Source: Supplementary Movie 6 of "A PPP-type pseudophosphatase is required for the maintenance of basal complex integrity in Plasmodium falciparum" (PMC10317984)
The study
The authors examine PfPPP8, a protein found in an earlier pull-down with the basal complex protein PfCINCH, in blood-stage malaria parasites. Inside a red blood cell, one parent (a schizont) makes dozens of daughter cells and divides them all at once (segmentation). Each forming daughter has a basal complex, a contractile ring at the leading edge of its inner membrane complex.

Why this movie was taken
It is an additional replicate of the depleted condition, paired with a PfPPP8-sufficient movie. Parasites are PfPPP8-smV5Tet; PfBLEB-HaloTag, grown without anhydrotetracycline so that PfPPP8 is knocked down. Magenta is PfBLEB, a basal complex protein, labelled with a far-red HaloTag ligand; PfPPP8 itself is not shown. Single panel: a 3D rendering of live confocal stacks taken every 20 min. The printed clock runs from 00:00 to 05:00:00 (read as 5 h). Scale bar 1 µm. The viewing angle differs between the first and last frames (see the axis marker, lower left), so some apparent movement may be rotation of the rendering.

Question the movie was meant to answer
How do the number, size, shape and arrangement of the PfBLEB-labelled structures behave over time when PfPPP8 is depleted?

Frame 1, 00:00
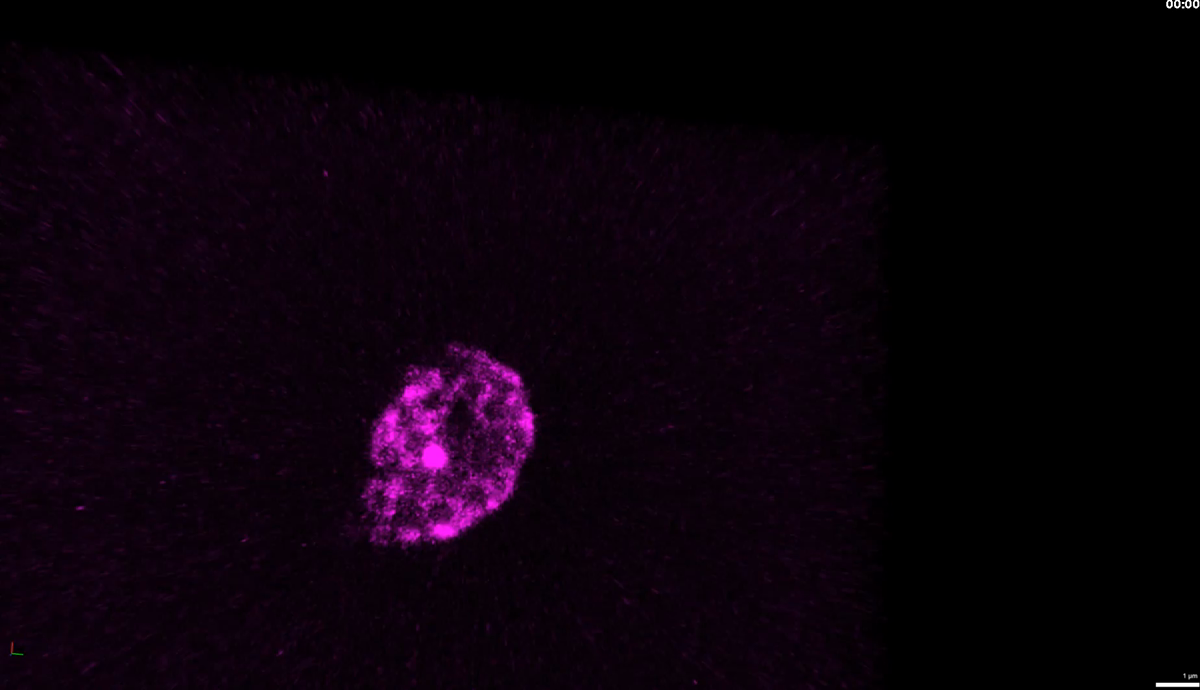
This is a single malaria schizont inside a red blood cell that cannot be seen, shown only by PfBLEB, a component of the basal complex. In normal segmentation, each daughter builds an inner membrane complex from its apical end, close to a nucleus. A basal complex ring sits at that sheet's leading edge, widens as the daughter grows, then narrows toward the basal end, where it helps separate the daughter from the shared cytoplasm. Dozens of rings must do this in near synchrony, each staying distinct and roughly matched in size. Here PfPPP8 has been knocked down, so PfBLEB will report whether rings still form, stay separate, expand evenly and contract.

At the start, the parasite contains PfBLEB, but no set of separate, closed rings can be made out. The protein is spread in a grainy, patchy pattern through a body roughly 4–5 µm across, with denser patches along its edge and one compact, much brighter focus. The schizont is probably before or very early in ring assembly, with much of its PfBLEB still unassembled, although small, crowded rings could be blurred together. The dim gaps may be nuclei or the food vacuole, and the bright focus could be a local PfBLEB accumulation or an aggregate; one marker cannot tell.

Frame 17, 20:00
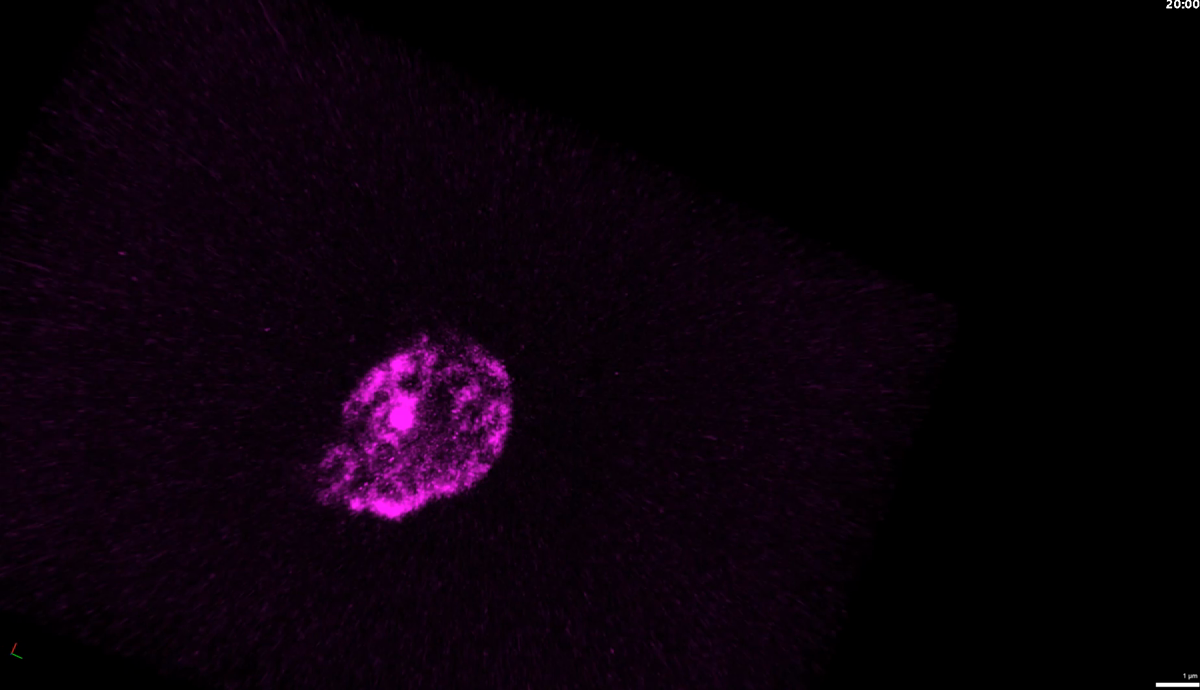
The schizont has begun to redistribute PfBLEB, but it still has not resolved it into a set of separate rings. The compact bright focus persists and now merges with a dense patch beside it. PfBLEB also runs as a more continuous dense band along one edge of the parasite, where there had been separate patches. Short curved strands border some of the dim gaps, and they could be parts of rings or simply PfBLEB squeezed between nuclei and other organelles.

The rendering turns while the clock still reads 00:00 without altering this pattern much, so the new arrangement probably reflects real change over 20 min, although parasite movement and the new angle may contribute. The focus lasting this long argues against passing noise and fits a stable accumulation, but not specifically an aggregate. PfBLEB may be gathering onto early inner membrane complex edges; whether PfPPP8 loss is already disturbing that cannot be judged yet.

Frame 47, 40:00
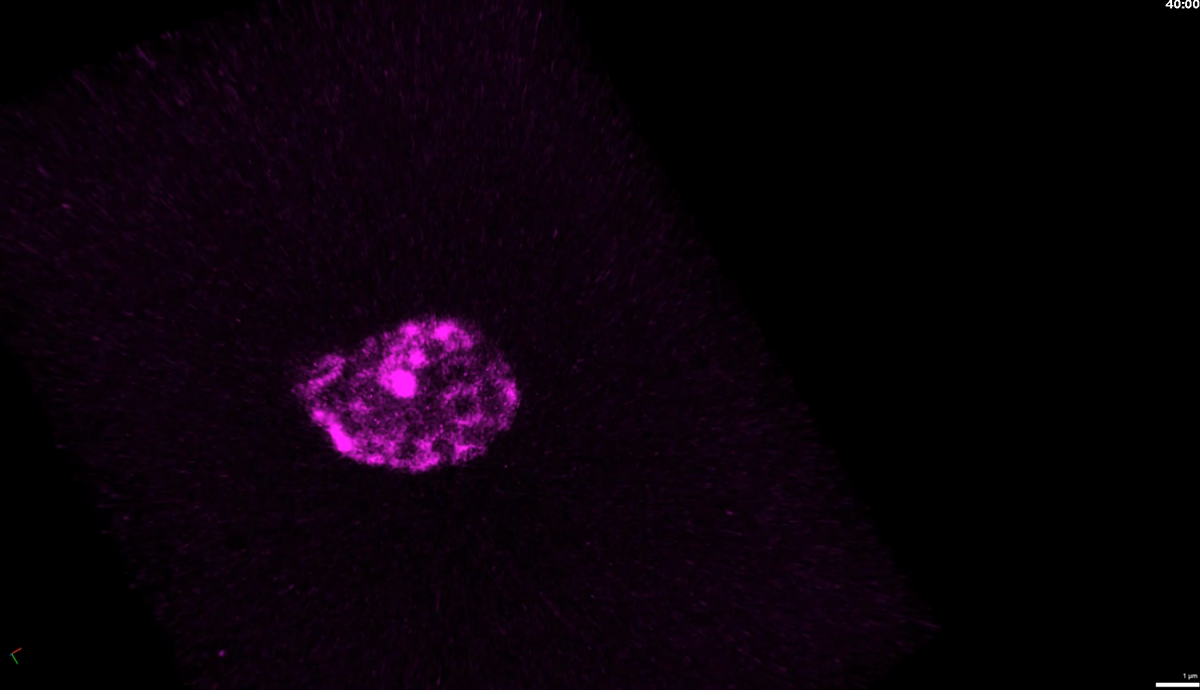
The schizont now appears to be sorting PfBLEB into curved outlines, the first real hint of basal complexes taking shape. At the parasite's tapered end, a loose, grainy outline has become a cleaner, elongated loop about 1 µm long, perhaps a ring seen obliquely. On the opposite side, PfBLEB partly encircles a dim gap of similar size. The dense band along the edge is now less continuous, with one strong patch left near the tapered end. These differences appear with the new time point, whereas rotation at 20:00 barely altered the pattern, so PfBLEB has probably rearranged.

The likely process is PfBLEB assembling at the leading edges of growing inner membrane complexes, although outlines around nuclei could look alike. Much of the protein remains diffuse, and the outlines are too few and incomplete to count or compare. The bright focus persists beside a smaller patch, so it has not visibly been drawn into a ring. PfPPP8 depletion has not visibly prevented this early organization, but uneven assembly cannot yet be called a defect.

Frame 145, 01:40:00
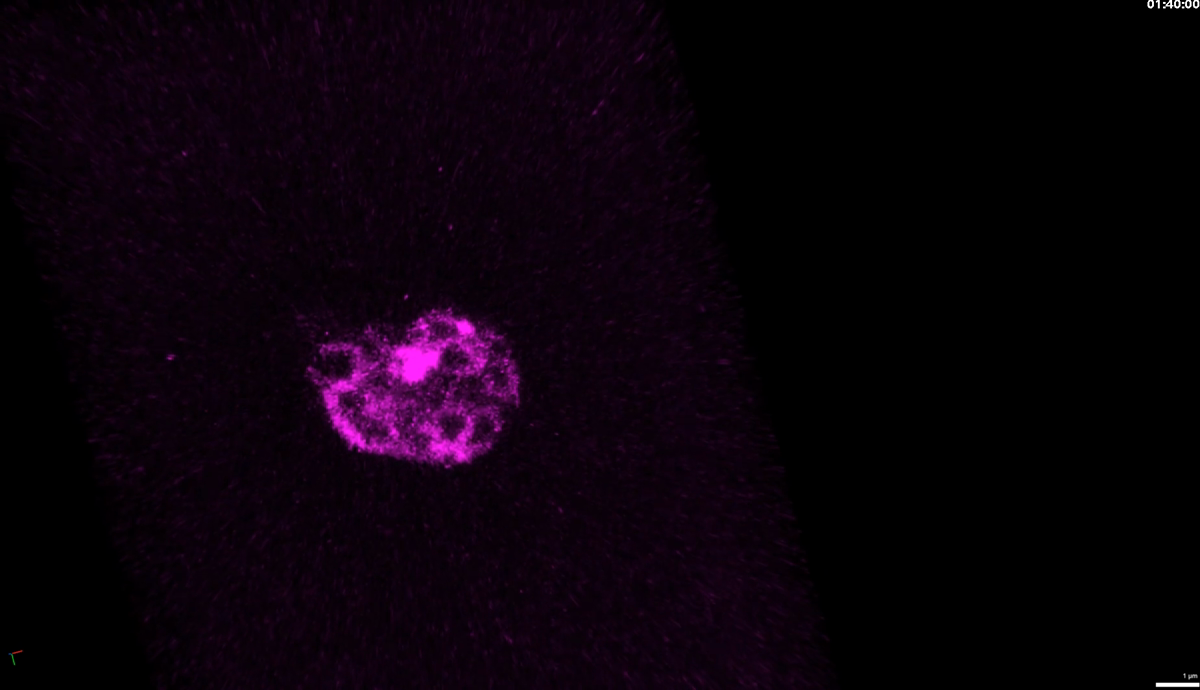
The schizont now carries PfBLEB around a set of small, rounded gaps, as expected if basal complexes are assembling and widening at the edges of growing inner membrane complexes. Eight to ten outlines can be picked out at 01:00. At 01:20 about eight stand clear, most of them 0.5–0.7 µm across, still below the roughly 1 µm that P. falciparum rings reach at their widest (PMC11175456). The view barely turns between these steps, so this is probably real assembly, although the parasite may move.

The small outlines are fairly alike in size, so PfPPP8 depletion has not visibly stopped early rings from forming or made them grossly unequal. Their separation is less secure. Two neighbours behind the dense edge band share a wall of PfBLEB that is nearly as bright as their other borders at 01:20 and clearly weaker at 01:40. Thinning of a shared border would fit basal complexes starting to join, but crowding in projection, or cytoplasmic PfBLEB excluded from nuclei, could look similar.

Between 01:00 and 01:20 the bright focus extends into a neighbouring patch, and by 01:40 it is a broader mass. PfBLEB is probably accumulating there or patches are coalescing, rather than the focus dispersing into rings.

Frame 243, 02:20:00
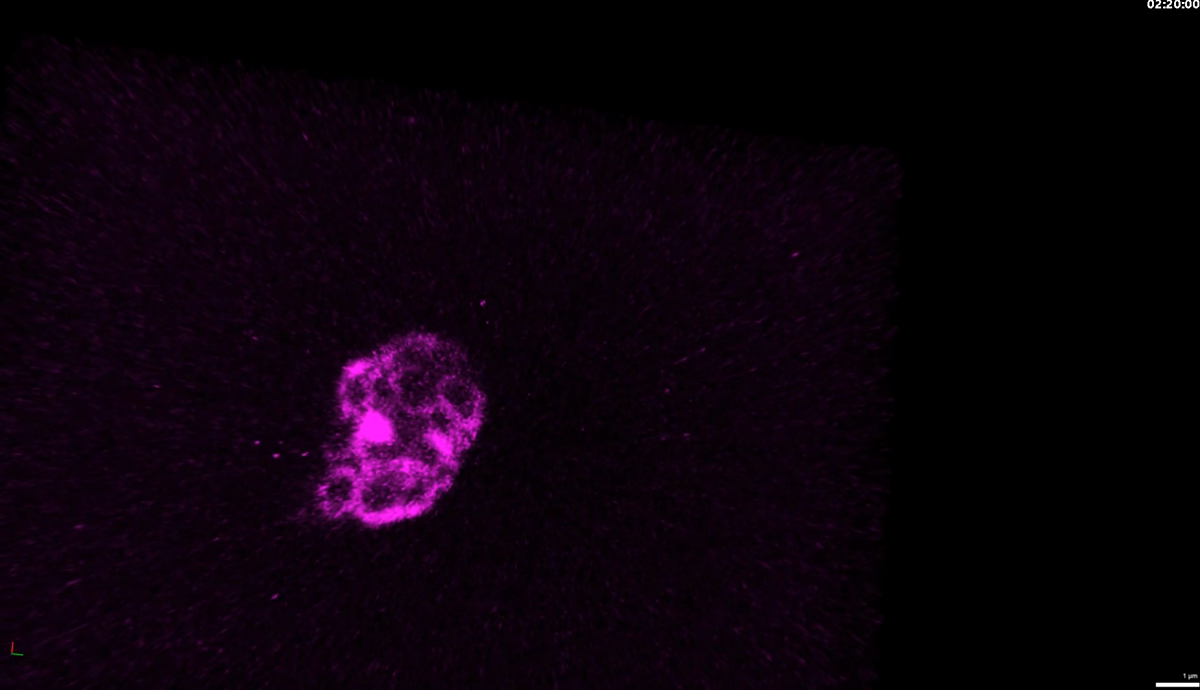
The schizont has concentrated more of its PfBLEB into continuous outlines, but its basal complexes no longer look alike in size. The clearest change comes with the 02:20 time point: behind the dense edge band near the tapered end, where two small gaps lay side by side through 02:00, PfBLEB now surrounds one large oval nearly 2 µm long. What remains of the wall between them is only about 0.6 as bright as the oval's inner border. The oval keeps its form as the view first turns, so rotation alone is unlikely to explain it. A ring about half as long lies beside it, and several outlines under 1 µm across border one another toward the other end.

Matched daughters should carry similar rings, and an oval this long exceeds the roughly 1 µm maximum reported for P. falciparum rings (PMC11175456). Two basal complexes joining as their shared border fails would explain both, as might follow from losing PfPPP8. The 20 min steps do not show the joining itself, though, and stacked rings or a ring around a large organelle could look similar.

The bright focus is compact again, so its broadening at 01:40 may have been partly overlap with a neighbouring patch. It still has not dispersed, and a second dense patch across the parasite has lengthened. No outline is clearly contracting yet.

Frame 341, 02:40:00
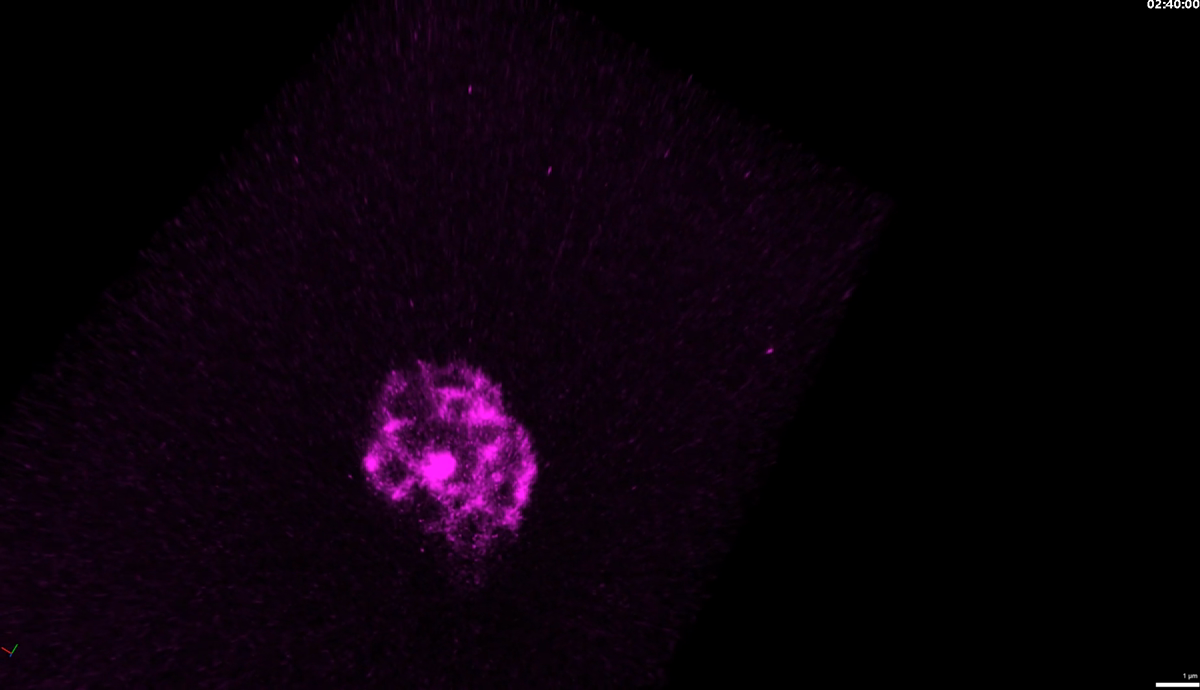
The schizont has not kept the PfBLEB arrangement it had 20 min ago, so its basal complexes are still being remodelled or the parasite has shifted. The large oval and its small neighbour stay recognisable while the view turns at 02:20, then change when the 02:40 time point appears. The small ring at the tapered tip is replaced by grainy PfBLEB, and nothing tighter takes its place, so it probably lost its form rather than contracted. The oval's thick edge band stays in position, but its inner border is less distinct and spots and short strands of PfBLEB cross the space it enclosed.

The oval may have broken up, tilted or been overlain by other structures. Because its outer band persists, it should not yet be written off as a passing crossing of strands. Irregular, linked strands would fit poor ring organisation without PfPPP8, but crowding could produce them too.

Beside the bright focus, a gap of about 0.6 µm that was already outlined at 02:20 is kept through the step, which makes it one of the steadier ring candidates. The focus is rounder but about as large, so it still appears to be a persistent PfBLEB accumulation rather than a store emptying into rings.

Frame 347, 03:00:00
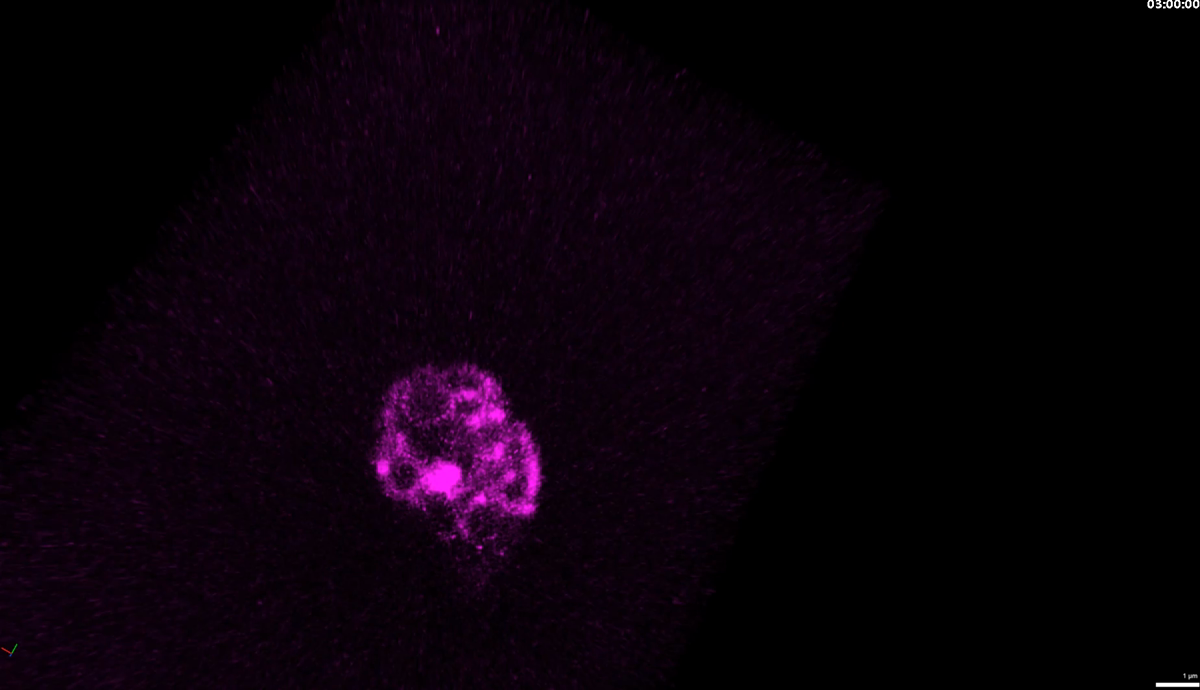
The schizont thins out part of its PfBLEB network instead of forming a matched set of tightening rings. Between 02:40 and 03:00 several linking strands on the broad side fade or break into short pieces. They leave a dim region more than 1 µm across, bounded mostly by grainy PfBLEB, and the PfBLEB-labelled outline loses about 8% of its area. The view hardly turns, so rotation explains little of this, although bleaching or parasite movement could thin weak strands.

The gap beside the bright focus is now a rounder, more closed outline about 0.6 µm across. It has held that size since 02:20, so it is a good candidate for a real basal complex, but one that is neither widening nor contracting. The edge band also persists and still borders a dim gap where the large oval lay, with spots of PfBLEB inside it.

The focus stays broad, so PfBLEB remains concentrated there. Uneven patches beside few closed rings fit poorly organised basal complexes without PfPPP8, though overlapping rings could still hide order.

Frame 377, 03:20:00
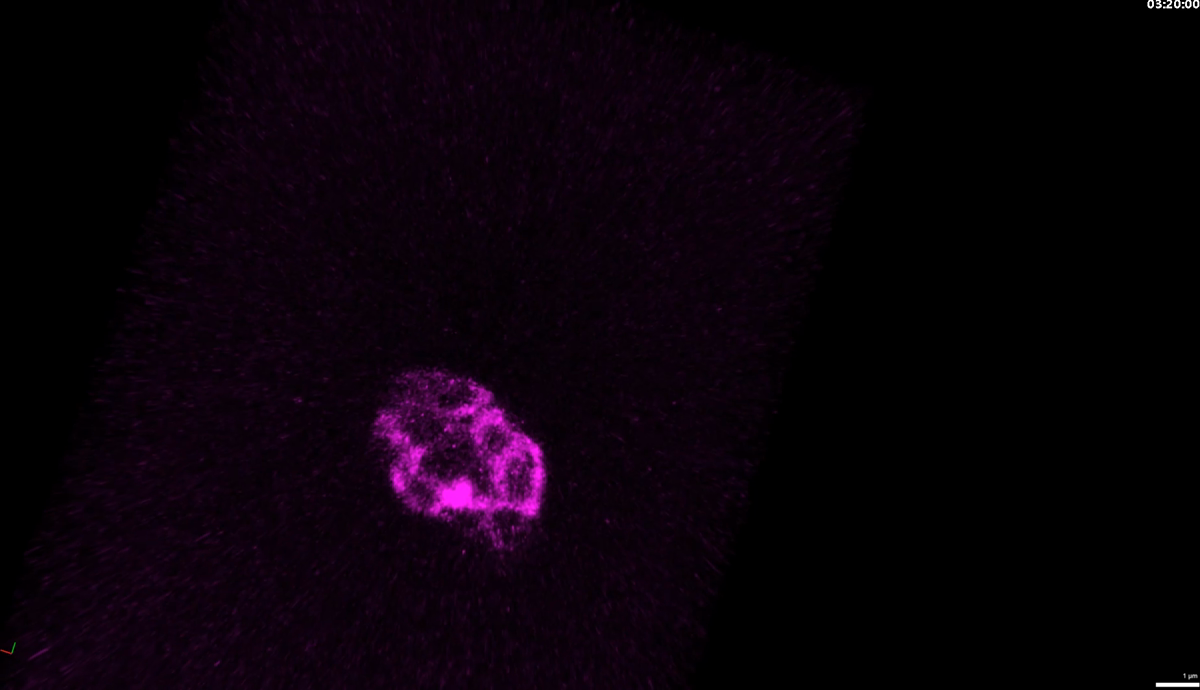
The schizont again shows its PfBLEB in continuous, linked outlines, partly reversing the fragmentation I described at 03:00. The pattern holds while the view turns at 03:00 and changes only with the new time point, so rotation alone is an unlikely cause, although the parasite may have shifted. The persistent edge band now forms the outer side of an elongated outline nearly 2 µm long. It lies where the 02:20 oval lay relative to the focus and the edge band, so this is probably the same compartment, hidden or distorted in between rather than lost. A gap of about 0.5 µm lies beside it, and thicker strands enclose a dim region of roughly 1.4 µm.

These compartments differ greatly in size and seem to share borders. A large compartment lasting an hour beside much smaller ones fits basal complexes that are uneven or joined without PfPPP8, but PfBLEB around nuclei or overlapping rings could look similar. The outline beside the bright focus is fainter but can still be made out at about 0.5 µm.

The focus is more compact and continuous with a dense band, so some PfBLEB may be shared between them. Nothing yet shows coordinated contraction.

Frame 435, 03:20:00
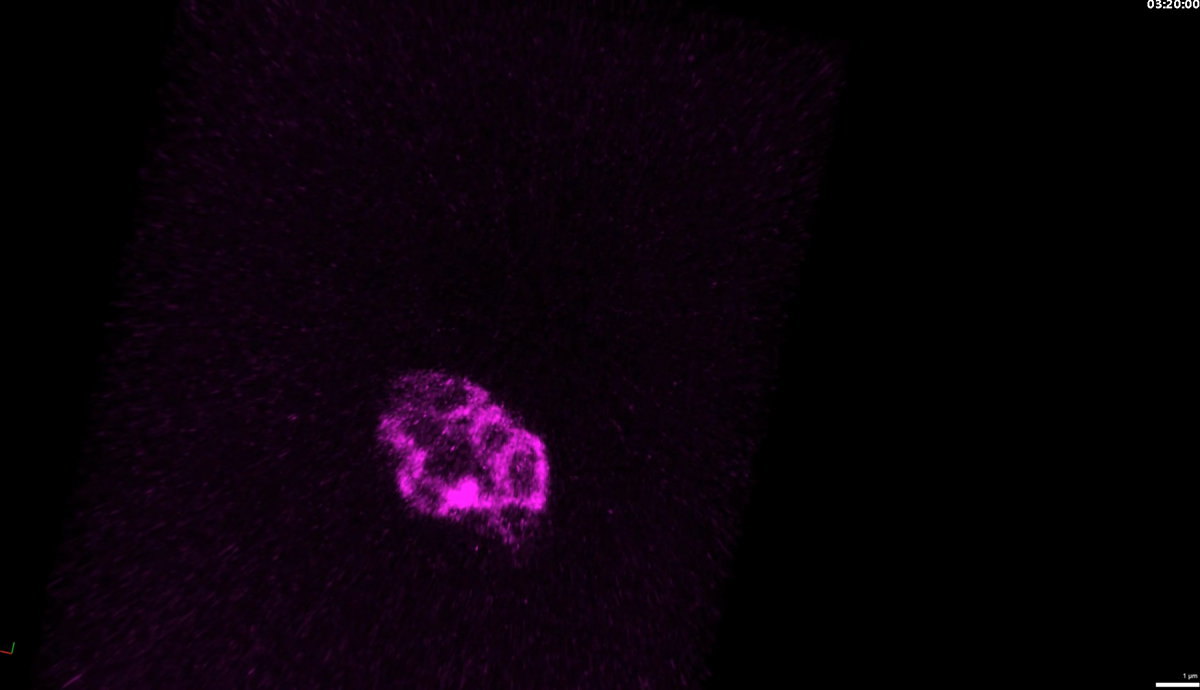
The schizont shows no new biology here: the clock stays at 03:20 and only the viewing angle shifts, so this is the same PfBLEB arrangement seen from a slightly different side.

That makes it a small test of the last note. The elongated outline behind the edge band, the roughly 0.5 µm gap beside it and the larger dim region all survive the turn, and their borders still appear shared. Strands that only happened to cross in projection might have begun to separate, so this modestly favours PfBLEB structures that really are joined or closely packed, as might follow from poor basal complex organisation without PfPPP8. The turn is too small to tell a flat ring from a PfBLEB-rich layer around a nucleus, or to exclude stacked rings.

The bright focus also stays continuous with its dense band, but this cannot show whether protein moves between them.

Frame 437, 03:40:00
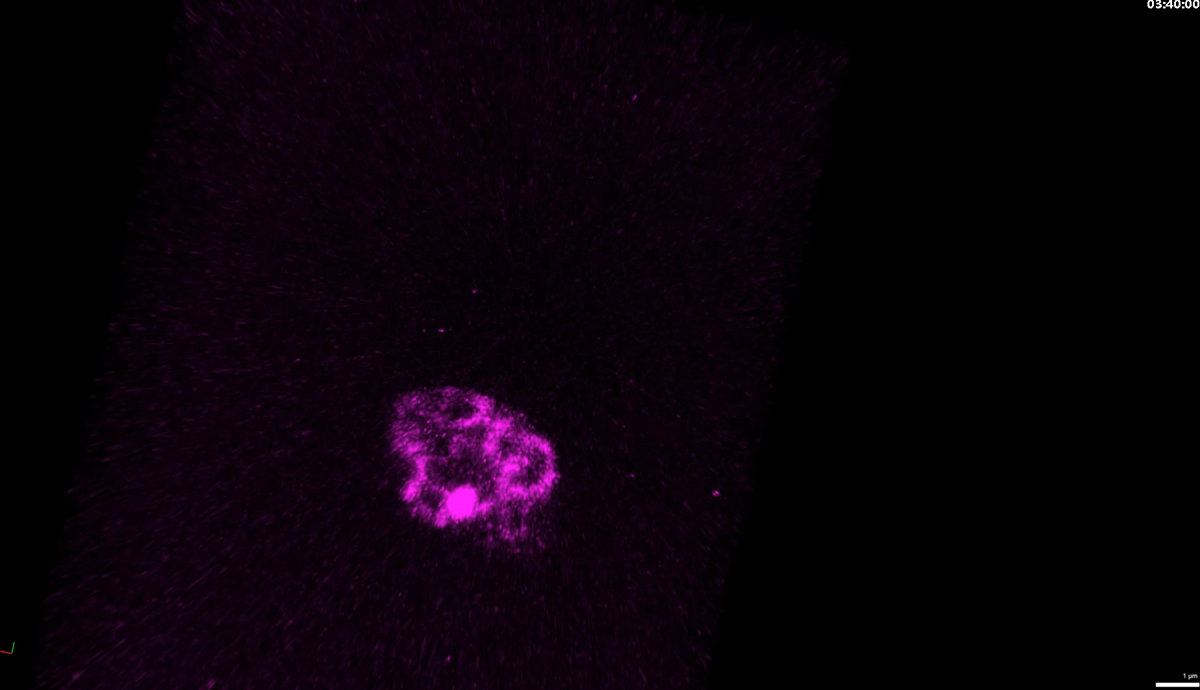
The schizont keeps several of its PfBLEB outlines but changes how they connect. The elongated outline at the edge becomes rounder, shortening from roughly 1.8 to 1.5 µm while its width hardly changes, and a dense patch thickens its inner border. A widened basal complex starting to close could do this, but so could a ring tilting, and no matching tightening appears elsewhere. At the broad end, a separate gap of about 0.6 µm becomes partly outlined, while grainy PfBLEB breaks up the large central dim region. Ring-like structures therefore remain unequal and poorly coordinated, as expected if PfPPP8 loss disrupts basal complex organisation, although overlap could still hide separate rings.

The bright focus is now rounder, and the dense band that joined it to the edge outline has largely faded. That weakens my suggestion that they shared PfBLEB. The focus has outlasted many of its neighbouring strands, so it is probably a stable accumulation or aggregate rather than a passing crossing point.

